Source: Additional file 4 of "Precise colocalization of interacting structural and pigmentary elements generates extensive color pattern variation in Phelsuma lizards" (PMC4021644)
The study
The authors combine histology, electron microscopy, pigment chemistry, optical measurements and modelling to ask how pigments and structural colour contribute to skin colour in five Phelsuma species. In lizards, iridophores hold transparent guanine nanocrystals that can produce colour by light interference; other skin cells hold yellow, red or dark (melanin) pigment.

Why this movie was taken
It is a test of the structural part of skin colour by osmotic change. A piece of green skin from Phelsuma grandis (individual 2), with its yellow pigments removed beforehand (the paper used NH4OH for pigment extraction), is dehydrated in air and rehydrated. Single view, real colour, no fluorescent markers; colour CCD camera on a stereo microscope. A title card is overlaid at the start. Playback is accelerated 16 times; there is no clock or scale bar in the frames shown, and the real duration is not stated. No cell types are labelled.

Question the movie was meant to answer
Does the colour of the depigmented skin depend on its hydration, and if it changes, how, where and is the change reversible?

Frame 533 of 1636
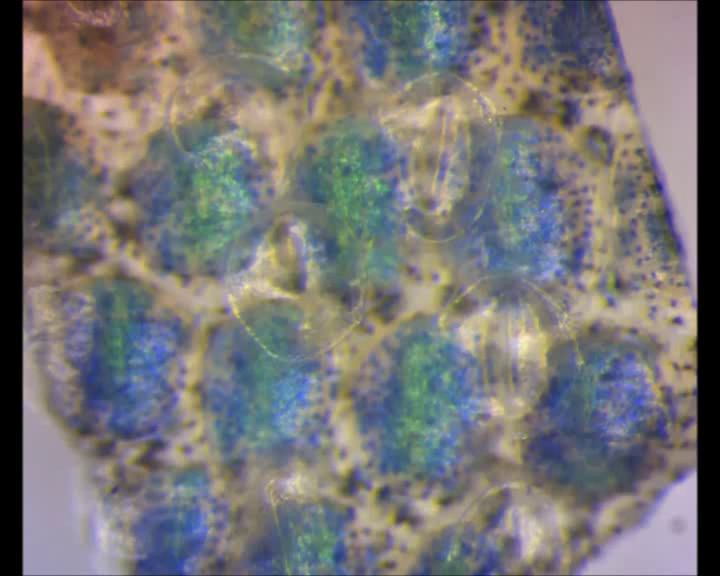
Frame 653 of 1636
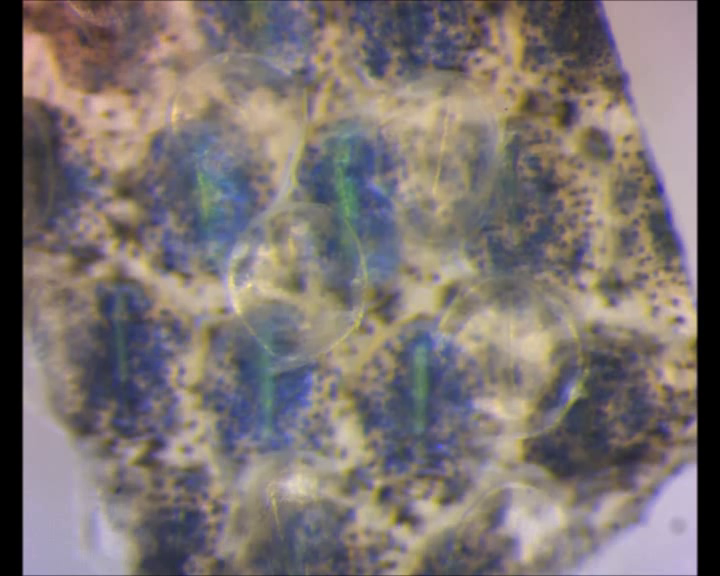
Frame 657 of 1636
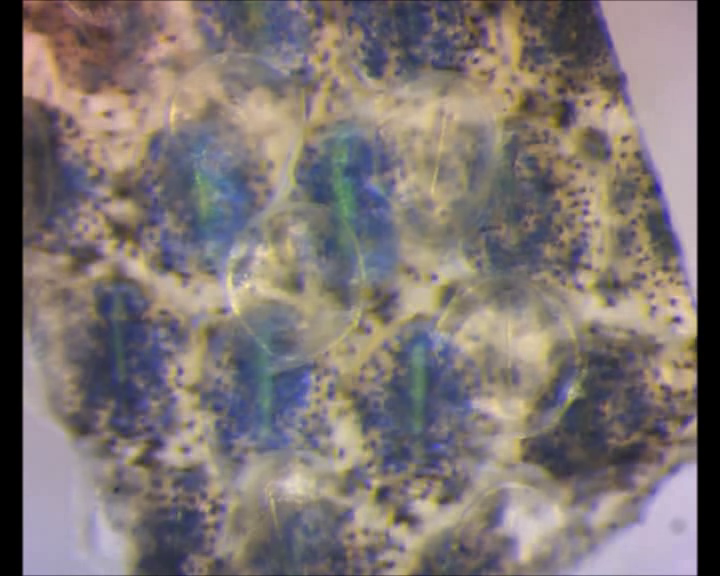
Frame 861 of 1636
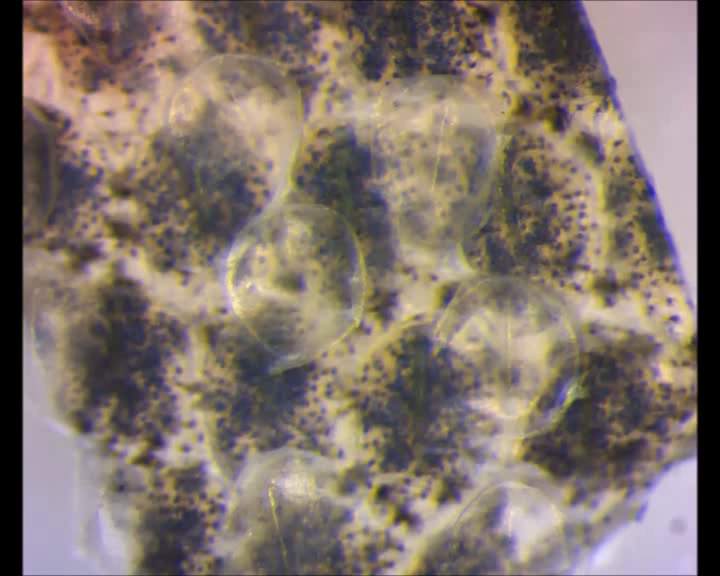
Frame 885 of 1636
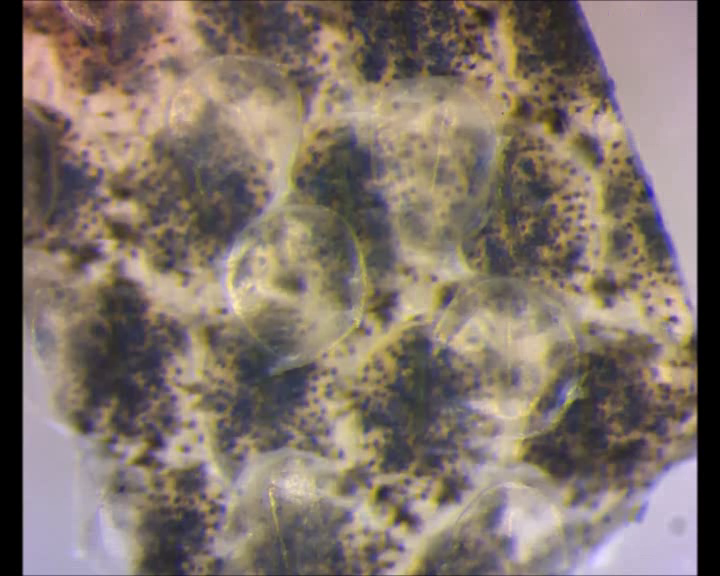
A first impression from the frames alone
Piece size and scale colour are out of step: colour changes before much of the shrinkage on drying, and re-expansion precedes colour on wetting. Seen: most of the hue change is over by about 653, yet the long cut edge keeps creeping inward to 885. After wetting, the edge has largely moved back by about 1030, while most scales are still blue or dark and green returns later. Inference: lateral strain of the dermis does not by itself set the reflected colour. For similar edge positions the colour differs between drying and wetting, which is a hysteresis loop. Iridophore water probably exchanges on its own schedule, possibly limited by a local barrier. Curling rather than shrinkage could account for part of the edge movement.

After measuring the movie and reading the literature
Gecko scale colour leads shrinkage, lags piece swelling
As one piece of gecko skin dries, its scales lose most of their green before most of the shrinking, and on wetting the cut edge springs back before the colour returns, but the mismatch is large only for four scales far from the cut edges and part of it comes from sudden mechanical jumps.

The timing the first reader saw is real, in one piece and one cycle. As the skin dries, the cut edge moves inward 24 px between frames 379 and 883, but only about 28% of that comes before 652, when roughly two thirds of the green is already gone. Tracked specks agree: whole-field area is unchanged up to 652 and then falls about 1.6%. On wetting, two thirds of the edge recovery is over by 928 while the scales are still dark; blue returns by about 1040 and green climbs until about 1400. In 7 of 7 scales green leads the scale's own shrinkage and lags its re-expansion.

The step from timing to a separate iridophore clock is weaker. Colour falls steeply at the wet end: 68-90% of green is lost at half shrinkage in 7 of 7 scales. Such a curve, followed down and back, gives colour-first on drying and colour-last on wetting without hysteresis. Edge movement also includes jumps at 652-664, at water addition and at 988-997. Removing the two that can be removed cuts the mean loop from 0.32-0.36 to 0.18-0.20 of range. And the loop depends on place: 3 of 3 scales near a cut margin show little of it, while 4 of 4 inner scales show it strongly, before and after step removal. Size and blue recover in nearly the same order across scales (Spearman 0.93). Water entering from the cut margins would explain this but was not observed; distance against colour time is only a trend (p=0.052).

Several results go against a fully ordinary account. Measured against each scale's own area, colour does not retrace: late in wetting, green is higher than at the same area during drying in 7 of 7 scales, and only four scales come close to closing even with a free correction. This residual loop has the opposite sign to the edge loop. It could come from real hysteresis, from thickness changing separately from width, or from changed optics: scale area is seen through a domed, wet or dry epidermis, and three scales lie under droplets. Green also nearly doubles from 1042 to 1366 at constant field size.

The paper reports the drying colour shift and transparency, but plots no size or rewetting path. Chameleon work reports an osmotic blue shift. So: observation confirmed, cause open. A pinned piece with thickness measured through several cycles would decide.

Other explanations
1. True hysteresis or a local barrier in or around iridophores (first reader): about 25%. For: inner-scale edge loop survives step removal (4 of 4); residual loop against scale area (late G-R 7 of 7); green rises from 0.110 to 0.204 between 1042 and 1366 while whole-field area changes by under 0.1%; green does not fully return. Against: margin scales (3 of 3) show little edge loop; the residual loop has the opposite sign (wet more coloured at equal scale area), which a slow iridophore barrier does not predict.
2. Curl, sticking and release, or refraction as the whole explanation of edge movement: about 15%, but a real contributor. For: steps at 652-664, 889-913, 988-997. Against: gradual shrinkage of tracked specks after 664; inner-scale loops survive removal of two steps. The 889-913 event cannot be removed.
3. Apparent scale area reflects lensing or flattening of the domed epidermis and different dry and wet optics, not true strain: about 35% for the scale-area result (overlaps with the others). A 1-7% area error would change the scale loops. It cannot be tested in one top view.
4. Tracking or exposure artefact alone: under 5% for the timing; one synthetic shrink of scale F was recovered (0.865 read as 0.862), but A, B and E lie under droplets or bubbles.

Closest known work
PMC4021644 (source, opened): same movie; reports blue shift and transparency on drying. Left as new: timing of colour against size, and its dependence on position, on both halves of the cycle. PMC4366488 (chameleon photonic crystals; opened at the osmotic passages only): hypertonic solution blue-shifts iridophores, with single-cell colour videography; same kind of effect; the passages read do not relate colour to tissue dimensions or a rewetting path. PMC5359605 (humidity-coloured film after a longhorn beetle; search abstract only, not opened): hydration-dependent structural colour in another system. Searches in checks returned nothing closer in open literature.

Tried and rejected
Whole-field affine alone hides within-scale change, so specks inside scales were tracked. An automatic margin mask missed most of the right and lower margins and gave non-significant correlations (rho 0.57, 0.46, 0.43; loop -0.45); it was replaced by hand-read margin lines, and both are reported. An earlier statement that curves 'nearly retrace' was narrowed: it holds only for early G-R, where the signal is low. A and B areas are doubtful at the dry end (B down to 0.81). Frames 889-913 and after 1402 were not interpreted. Dry-to-wet area calibration differs by roughly 0.5% between three bridges. In Additional file 3 five of six pressed scales gain 4-7% local area while relaxing and one loses 1% (control range 0.985-1.015); moving specular highlights could cause this, so it is not used. The wet half of scale area ends at 0.94-1.03 of frame 652, below the drying start of 1.04-1.10.

